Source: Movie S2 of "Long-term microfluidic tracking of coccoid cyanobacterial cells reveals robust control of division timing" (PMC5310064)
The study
The authors culture the unicellular photosynthetic cyanobacterium Synechocystis sp. PCC6803 in PDMS microfluidic chambers with controllable LED light. They follow individual cells and their lineages for days, using automated image analysis to measure cell size and the timing of cell-cycle events under continuous light or light-dark cycles.

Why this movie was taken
It is an example of single-cell tracking under continuous illumination, beginning with one cell. It is a single panel, label-free bright-field time-lapse (20x objective); there is no fluorescent marker. Red lines are not a stain: they are the boundaries of single cells drawn by the image analysis software. Chambers are 25 µm high, were treated with polylysine to help cells attach, and do not confine cells to one direction. The paper states that images were acquired every 10 min; the 246 frames carry no printed clock or scale bar, so the exact elapsed time and scale are not confirmed.

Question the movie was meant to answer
How do the size, shape, number and arrangement of the outlined cells change over time, if at all, under continuous light?

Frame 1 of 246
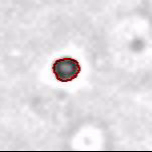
This founder cell of Synechocystis sits alone and shows no sign of dividing yet: its outline is a single rounded body, slightly longer in one axis (roughly 1.2 to 1), with no cleft across it. It may be in the growth phase between divisions, though one frame cannot show whether it is growing, and early septum assembly would be invisible at this resolution. The paler centre is probably bright-field refraction rather than an organelle.

Synechocystis is known to pack its periphery with thylakoid membranes, where phycobilisomes and chlorophyll harvest light. The resulting ATP and NADPH drive carbon fixation in carboxysomes, and so the synthesis of new envelope, protein and its many chromosome copies. A spherical cell of this kind lacks a fixed long axis; it grows, assembles an FtsZ ring at midcell and pinches into two hemispheres that round up again, with successive division planes often turned about 90 degrees.

Continuous light removes the nightly energy shortage that normally halts growth, so the experiment asks how size and division timing play out along one lineage. Polylysine should help keep daughters near each other, while the tall chamber leaves them free to arrange themselves in any direction, even upward out of focus.

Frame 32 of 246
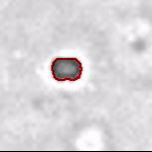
The founder cell is growing, and it gets longer rather than wider: its long axis has increased by about 15% while its width has hardly changed, taking the ratio from roughly 1.2 to nearly 1.4. The lengthening is gradual through the whole interval and keeps to the axis that was already slightly longer at the start. That fits new envelope being added mainly around midcell, where the two future hemispheres would form, with photosynthesis supplying the carbon and energy. A slow tilt of the cell in the tall chamber could add to the apparent lengthening.

A shallow notch appears halfway along one flank, across the long axis, at frames 29, 31 and 32. It is probably the first visible constriction, with an FtsZ ring guiding the septum inward, but it is barely deeper than the outline's usual jitter and the opposite flank stays flat. The cell is still one body, so division is not complete. At the stated interval this took about 5 h.

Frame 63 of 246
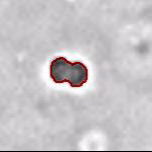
The founder cell is now clearly dividing, which supports the earlier reading of the notch as the start of constriction. The notch was shallow and one-sided at first, but indentations then persist on both flanks and deepen most by about frame 53, leaving a waist roughly 70% as wide as the lobes. After that the waist narrows little. An FtsZ-guided septum is probably building envelope inward at midcell, and this slow step still isn't complete after about 5 h at the stated interval.

The cell also keeps growing: its long axis gains about a fifth to a quarter, fastest early on, while the two similar-sized halves round up into future daughters. The pale centre becomes two patches before fading, as expected if each lobe refracts light separately. The doublet's axis turns slightly, perhaps from uneven adhesion or constriction.

One outline still encloses both halves; bright field cannot show whether a septum already separates their cytoplasm.

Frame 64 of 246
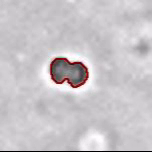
The founder is still in the same late stage of constriction: one outline encloses both lobes, and neither lobe's size nor the doublet's axis has measurably changed. The cleft on one flank looks sharper, and the waist perhaps slightly narrower, while the opposite notch is about the same. A single step, nominally 10 min, against a constriction that has already taken hours should bring very little real ingrowth, so this difference could be no more than outline jitter or a small focus change.

If the deeper cleft persists, it would fit a septum still closing, or envelope being split between daughters already sealed from each other. In other bacteria, septal wall synthesis and the hydrolases that part the daughters set the pace of these last steps, but this movie shows neither. Separation into two tracked cells has not yet happened.

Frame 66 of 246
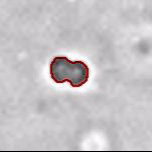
The founder is still held at the same late stage of constriction: two similar-sized lobes share one outline, with no measurable growth or turning of the doublet over a nominal 20 min. The sharper cleft noted at frame 64 remains in the next frame but is shallower and blunter by the last one, so the waist shows no lasting narrowing. Septal wall, once built, would not be expected to retreat within minutes. The earlier difference is therefore best read as variation in focus or outline, not as ingrowth or the start of daughter separation.

The pale patch in each lobe is more distinct again, which fits light refracting through two rounded halves under slightly different focus, rather than any internal reorganisation. Septum synthesis may well be continuing, but too slowly to see here, and the cytoplasm could already be partitioned behind this unchanged waist.

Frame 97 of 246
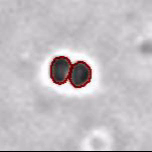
The founder has become two daughters that remain pressed together. It is still traced as one body with a deep waist at frame 79; at frame 80 each half has its own outline, and this persists. That single step dates when the cleft became sharp enough for the software to split the cell; the cytoplasm may have been sealed earlier. The septum has probably closed and been remodelled into two new poles, while shared envelope, adhesion to the polylysine, or both keep the siblings together.

The pair's overall length increases by about 7% over a nominal 5 h, mostly before the split. The cell is therefore still growing late in constriction, whereas the joined daughters enlarge by only a few percent by frame 97, close to the error of the outlines. Each daughter is longer parallel to the shared wall (roughly 1.3 to 1), as expected of a halved cell, and neither has a new cleft. If they keep lengthening that way, the next septa would lie about 90 degrees to this one; perpendicular Z-rings have been seen in deeply constricted Synechocystis daughters [PMC7766704]. Their late darkening accompanies a focus change, so it does not show pigment gain, and it may also hide some growth.

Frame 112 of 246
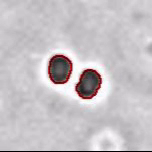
The two siblings have let go of each other. A gap opens between them by frame 99 and widens steadily, until their centres are roughly 60% farther apart over a nominal 2.5 h. Growth cannot push cells that no longer touch, so envelope remodelling has probably finished separating the new poles. Judged against surrounding debris, both cells shift, in different directions. Uniform flow alone would not do this; uneven adhesion or slow pilus-driven twitching, known in motile Synechocystis strains, could.

Both daughters enlarge once apart: their outlined areas rise by a little over a tenth from frame 99, one mainly by lengthening (about 7%) and the other mainly by widening (about 9%).

The lengthening daughter may already be starting its next division: the flank facing its sibling bears a faint notch around frames 107–109 that is sharper at 111–112, with a shallower indentation opposite. This cleft crosses its long axis, supporting the expected turn of about 90 degrees from the founder's septum. The widening sister carries only a slight mark on its own sibling-facing flank, where the two bright halos meet, so part of the first notch could be optical. If the notch is real, the sisters are already out of step despite sharing birth and light.

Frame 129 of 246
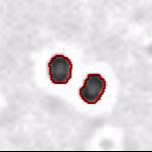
The dividing daughter stays in early constriction and still forms one body. Its cleft on the sibling-facing flank has now persisted for a nominal 3 h or so, making a real septation site more likely. The cleft's depth fluctuates, and although it looks sharp at the end, the opposite indentation comes and goes and is nearly flat by then, so steady narrowing isn't established. Septal envelope synthesis is probably continuing slowly beneath this shape, as in the founder; a tilted division plane could make the furrow look one-sided.

This daughter also moves farther from its sister, gradually and unevenly, until their centres are nearly a fifth farther apart. The sister now holds its position relative to nearby debris, so only one cell is moving, probably through weaker adhesion or slow pilus activity.

The sister's brief narrowing reverses and it shows no cleft. Neither cell measurably enlarges, but a few percent of growth in length would be hidden by the focus change and outline jitter.

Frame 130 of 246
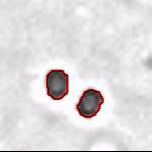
The dividing daughter is still one body in early constriction, and no division or separation occurs in this single step, nominally 10 min. Its indentation facing the sister becomes shallower, while a small notch appears on the opposite flank at about the same level. Built septal wall would not be expected to retreat, or a furrow to switch sides, this quickly, so the exchange probably reflects focus or outline jitter. It does weaken the earlier idea that a tilted division plane makes the furrow one-sided: marks on either flank at midcell fit a septum crossing the long axis, probably growing inward around the whole circumference.

The sister keeps its length and shows no midcell cleft; its slightly narrower outline is within the earlier fluctuations.

Both cells shift together with the surrounding debris, and their spacing hardly changes, so this is a field displacement rather than twitching or lost adhesion.

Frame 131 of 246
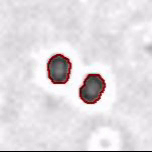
The dividing daughter is still in early constriction and remains one body. Its cleft facing the sister is deep again after flattening one step earlier, while the opposite flank keeps only a slight step. Envelope cannot plausibly be built or lost this fast in a nominal 10 min, so the change in depth is probably focus or outline jitter rather than a burst of ingrowth. What carries information is the place: the mark keeps returning to about the same midcell level, as expected of a fixed septation site where FtsZ-guided wall synthesis proceeds too slowly to see in one step.

The last note leaned too far towards symmetrical ingrowth, because the sister-facing furrow is again the stronger one; uneven ingrowth or a tilted division plane remains possible.

The sister recovers its slightly greater width but not its length, and shows no midcell cleft, so it still lags. Both cells move together with the debris and keep their spacing, so neither is crawling.

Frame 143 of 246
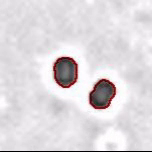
The dividing daughter is still one body and probably still building its septum. Its furrow nearly flattens for much of this nominal 2 h, most completely from frame 135 to 139, and returns at about the same midcell level, with notches on both flanks at frames 140 and 143. The recurring place fits a fixed septation site. The two-sided waist favours ingrowth around the circumference over the one-sided furrow considered at frame 131, but it vanishes again at 141 and needs to persist.

About 6 h after its first faint notch, this daughter has lengthened by only about 3%, whereas the founder gained a fifth while its waist formed, and its waist has not measurably deepened. Its growth may be slower, or partly hidden along the viewing axis. The sister also grows slowly, by a few percent in length since frame 112, and shows no cleft.

The dividing daughter also resumes moving away, mostly between frames 135 and 141, adding about a tenth to the spacing. The sister largely moves with the debris, so weak adhesion or slow pilus activity in one cell remains likely.

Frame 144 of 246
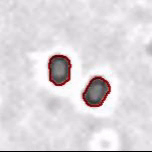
The dividing daughter remains one body, and the two-sided waist at the end of the last interval has not lasted: its sister-facing flank is almost straight again and the opposite flank keeps only a slight step near midcell. A septum should not be undone in a nominal 10 min. Both cells also look paler inside, so a focus change altering the traced outline is the likelier cause. The frame 143 waist therefore no longer favours ingrowth around the circumference over a one-sided furrow. Septal synthesis may still be continuing, but this step shows no progress.

The sister keeps its length and looks slightly narrower, as it has before with later recovery, so this is not evidence of shrinkage; the small bumps on its outline do not form a midcell cleft.

Both cells shift together with the nearby debris and keep their spacing, so the dividing daughter's earlier movement away does not continue here.

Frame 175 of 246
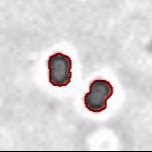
The dividing daughter has now entered an unmistakable constriction while it goes on growing, though it remains one body. Indentations recur on both flanks from about frame 146 and stay from the mid-150s, deepening until the waist is roughly four-fifths of lobe width. The two flanks deepen about equally, which restores the circumferential ingrowth that the frame 144 note no longer favoured. FtsZ-guided septal synthesis is probably advancing at the same midcell site. The cleft looks deeper in darker, differently focused frames, but the trend continues across those changes. About 11 h have passed, nominally, since the first faint notch, but only 3–5 h since this steady deepening began, so the earlier marks may not have been active constriction. The daughter also lengthens by about 8% and gains about a tenth in area, so growth and reshaping proceed together.

The sister lengthens by a similar 8–9%, gradually, and widens slightly, suggesting envelope growth mostly along its long axis. A small midcell notch at the end could be its first constriction, but needs to persist.

The pair's spacing increases by nearly a tenth, mostly after frame 170, as the dividing daughter moves away again.

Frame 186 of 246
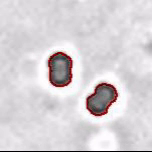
The dividing daughter is still one body in mid-constriction. Its waist persists on both flanks but doesn't measurably narrow over a nominal 110 min, staying near four-fifths of lobe width. The shape therefore supports an established septation site, where inward envelope synthesis is probably continuing too slowly to resolve. This daughter lengthens gradually by about 3%, continuing the growth seen in the previous hours, as the founder did during constriction; a change in tilt could contribute.

It also moves farther from its sister, adding about a tenth to their spacing, while its axis turns by about 10 degrees. The sister and nearby debris stay nearly in place, so weak adhesion or slow pilus activity in this one cell remains likely.

The sister's midcell notch does not persist: it vanishes, returns faintly around frames 181–182, vanishes again, and ends as slight steps on the flanks. Its constriction remains unconfirmed, although a roughly 3% gain in length is consistent with continued elongation toward division.

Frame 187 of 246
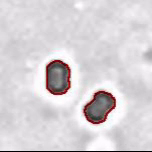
The dividing daughter remains one body in mid-constriction, with no resolvable progress in this single step, nominally 10 min. Both flanks keep their indentations at the same midcell level. The sister-facing furrow looks smoother and blunter, but built septal wall would not be expected to retreat this fast, so outline or focus jitter is the likelier cause. Septal synthesis is probably continuing too slowly to see.

The sister keeps its length and, within jitter, its width. A tiny notch marks its flank facing the dividing daughter, close to midcell, while the opposite flank is now straight. The place suits a future septum across its long axis, but earlier notches here vanished, so its constriction stays unconfirmed.

Both cells shift together with the nearby debris and their spacing is unchanged. This is a field displacement, and the dividing daughter's own movement away does not measurably continue here.

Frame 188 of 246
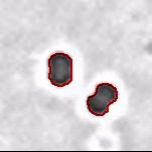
The dividing daughter remains one body in mid-constriction. Both furrows look sharper at the same midcell level and the waist perhaps slightly narrower, but neither lobe measurably grows. Both cells darken inside and nearby debris changes appearance too, so a focus shift probably sharpens the cleft. In a nominal 10 min, little real ingrowth is expected. The return of the sister-facing furrow after its blunter look at frame 187 supports a fixed septation site, where FtsZ-guided envelope synthesis is probably continuing slowly.

The sister keeps its length and width within jitter. Its tiny notch facing the dividing daughter is gone, and a similar one now marks the opposite flank near midcell. A furrow would not be expected to switch sides this fast, so its constriction stays unconfirmed, although the recurring midcell position suits a future septum across its long axis.

Both cells shift with the debris and keep their spacing, so neither is crawling.

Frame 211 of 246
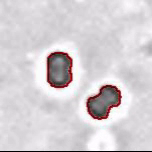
The dividing daughter is still one body, but its constriction is advancing. Its long axis grows gradually by about 8% over a nominal 4 h, as the two lobes round up, widen and spread apart. The clefts on both flanks deepen steadily, taking the waist to nearly three-quarters of lobe width, mainly because the lobes bulge while the waist itself hardly narrows. Septal envelope is probably being built while the cell keeps elongating. About 17 h have passed since its first faint notch, roughly twice the founder's time from notch to split, but only about 9–10 h since its constriction began to deepen steadily, so how far its pace differs from the founder's depends on when ingrowth really started.

The sister also lengthens by about 7–8%. A shallow midcell notch recurs on its flank facing the dividing daughter from frames 191–192, moves to the opposite flank for a few frames around 195–196 and 200–204, and marks both flanks at 197–199 and 206–207. This is the best evidence yet that its own constriction is beginning, although the opposite flank ends straight.

Spacing rises by about 7%, with the sister nearly in place; lopsided growth against uneven adhesion, or slow pilus activity, could explain it.

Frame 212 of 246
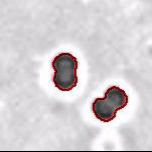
The sister is probably in early constriction too: both flanks now bend inward near midcell, leaving a waist nearly nine-tenths of lobe width, where frame 211 had a notch on one side only. This is the shape expected if FtsZ-guided envelope synthesis is proceeding around the circumference, across the cell's long axis. Such a change, with an apparent 5% gain in length, is too fast to be real growth in a nominal 10 min. Both cells also look darker inside, so a focus change probably revealed a shallow waist already forming. It still needs to persist, since earlier marks here switched sides or vanished.

The dividing daughter remains one body of unchanged length. Its furrow facing the sister looks sharper and the waist perhaps slightly narrower, but the same focus change could account for this, so no septal progress is established.

Both cells shift with the debris and keep their spacing, so neither measurably crawls.

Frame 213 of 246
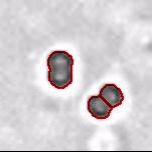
The dividing daughter is now traced as two cells, bringing the lineage to three outlined bodies. The boundary crosses its long axis at the established midcell furrow and leaves two similar-sized halves pressed together, with no measurable gain in overall length. Septum closure in one nominal 10 min step is unlikely; closure was probably earlier or still nearly complete, and the cleft has only now become distinct enough for the software to cut there. The split must persist, but as dated it comes about 17 h after the first faint notch, and about 9–10 h after the furrows began to deepen steadily. The founder took about 8 h from its first notch, or 6–7 h from steady deepening, so this daughter is slower, by how much depending on which start is used. The new septum now lies about 60 degrees from the founder's, but this cell has turned by roughly 30 degrees since it left its sister; in the cell's own frame the turn is close to 90 degrees.

The sister's two-sided waist does not last: one flank is straight and the other keeps a tiny midcell notch. Two pale patches appear inside, as in the constricting founder, but a focus change could produce them, so its constriction remains probable rather than established. Spacing between the sisters' positions is unchanged.

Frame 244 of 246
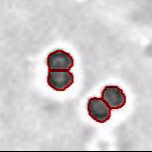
The lineage has probably gone from three cells to four, as the sister completes the division its sister finished earlier. A furrow on its flank facing the other pair recurs from about frame 215 and is clear by 220–231, while the opposite notch comes and goes; from about frame 234 both flanks are usually indented, apart from a flatter outline at 238, so its constriction is now established. At frame 243 the sister is traced as two similar halves, split across its long axis after a length gain of about 7–9%, and the split is still there at 244. The septum has probably closed or nearly so, though this new outline must persist.

The earlier split does persist, confirming frame 213. Those daughters stay in contact, but their clefts deepen from about four-fifths to two-thirds of lobe width, their centres move apart by about a tenth, and each enlarges by about a tenth as an oval parallel to the shared boundary. The boundary itself hardly shortens, so the waist forms mainly because each new cell grows and rounds up beside it. Septal envelope is probably being remodelled into rounded poles while growth continues.

Nominally, the siblings took about 22 h and 27 h from birth to split, and the sister needed only about 8–9 h from its recurring notch, like the founder. Steady light supports division but does not synchronise siblings.

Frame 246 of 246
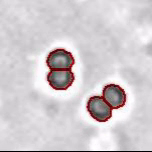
The lineage ends as four cells, because the sister's split persists in both later frames. Its two similar halves keep the same boundary and no measurable length is gained over a nominal 20 min. The waist looks one-sided at first and indents on both flanks by the end, which fits a septum formed around the circumference. The paler interiors point to a focus change, though, so real ingrowth is not shown. The septum has probably closed, with envelope remodelling yet to round up and part the new poles; bright field cannot show whether the cytoplasm is sealed.

The older daughter pair stays joined, with unchanged spacing between centres, so its separation has not measurably advanced. All four cells shift together with the debris and return, so none is crawling.

Over a nominal 41 h of continuous light, one cell has thus produced two touching pairs through two rounds of division, the second unsynchronised between siblings.

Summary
Synechocystis is known to use light captured by thylakoids to fix carbon and build new envelope, while FtsZ guides septation at midcell. In this lineage, one cell became four in about 41 h (all times assume 10 min per frame). The founder elongated, showed a first notch at about 5 h (frames 29–32), and was traced as two cells by about 13 h (frame 80). Its daughters lost contact by about 16 h (frame 99). One daughter bore a faint notch at about 18 h (frames 107–109) that came and went with focus and outline jitter; its constriction deepened steadily only from about 25–26 h (frames 153–158), and it split at about 35 h (frame 213). Its sister elongated with little sign of constriction until about 32 h (frame 191), then split by about 40 h (frame 243). Both daughters kept growing through these hours, including during constriction. Each cell was already divided when it was still pressed to its sibling, so partition and separation look like distinct steps. Septal closure itself cannot be seen, so the split times date when the cleft became traceable.

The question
Partly answered. Number is clear: one outlined cell (frame 1), two (frame 80), three (frame 213), four (frame 243, persisting to 246). Shape cycles from rounded to elongated (frames 32, 188) to waisted (frames 53, 175) to two bodies. Total outlined area rises roughly three- to three-and-a-half-fold between frames 1 and 246, and each daughter nearly doubles in area between its birth and its own split, so individual cells end a little below the founder's starting size; focus changes make exact sizes uncertain. Arrangement changes from touching siblings (frame 97) to separated cells (frames 99–143) to two touching pairs (frame 246). Without a dark or light-dark comparison in this movie, and with one small lineage, it cannot show that continuous light causes these rates.

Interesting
1. Siblings differ in cycle length (22 and 27 h), and both are slower than the mean generation time of 16.9 h given for continuous light in the same study. Outlined area doubles in about 16 h in the founder but about 30 h in its daughters, so slower growth may explain it, though tilt or focus could contribute. Constriction times are less certain: about 17 h from first faint notch to split in one daughter against about 8 h in the founder and sister, but only about 9–10 h against the founder's 6–7 h when counted from steady deepening. FtsZ-fluorescent fusions with a membrane dye, across many lineages, would date the start properly.

2. Both daughters shift as contact is lost, but afterwards only one keeps moving away, mainly in two episodes (frames 135–141 and 170–186), and its axis turns by roughly 20° between frames 143 and 246. In the study's own movie of separating siblings the jump usually takes 10–20 min, whereas this gap widens over hours. The movement is fairly certain; its cause is not. Weak adhesion, uneven growth or pilus activity are possible; thick pili drive motility in some Synechocystis substrains but not others [PMC7076178]. Compare *pilA* or *pilB* mutants, with flow varied.

3. Both second-round septa lie at a large angle to the founder's: about 75° in the stationary sister, and about 60° in the other, which had turned by roughly 30° since separation. Perpendicular Z-rings have been reported in constricted Synechocystis daughters [PMC7766704]. Daughters are born elongated parallel to the old septum, so inherited shape could set the next plane. Confidence is moderate with only two divisions, one in a rotating cell. Changing cell shape in microwells, or perturbing Min proteins, would test it.

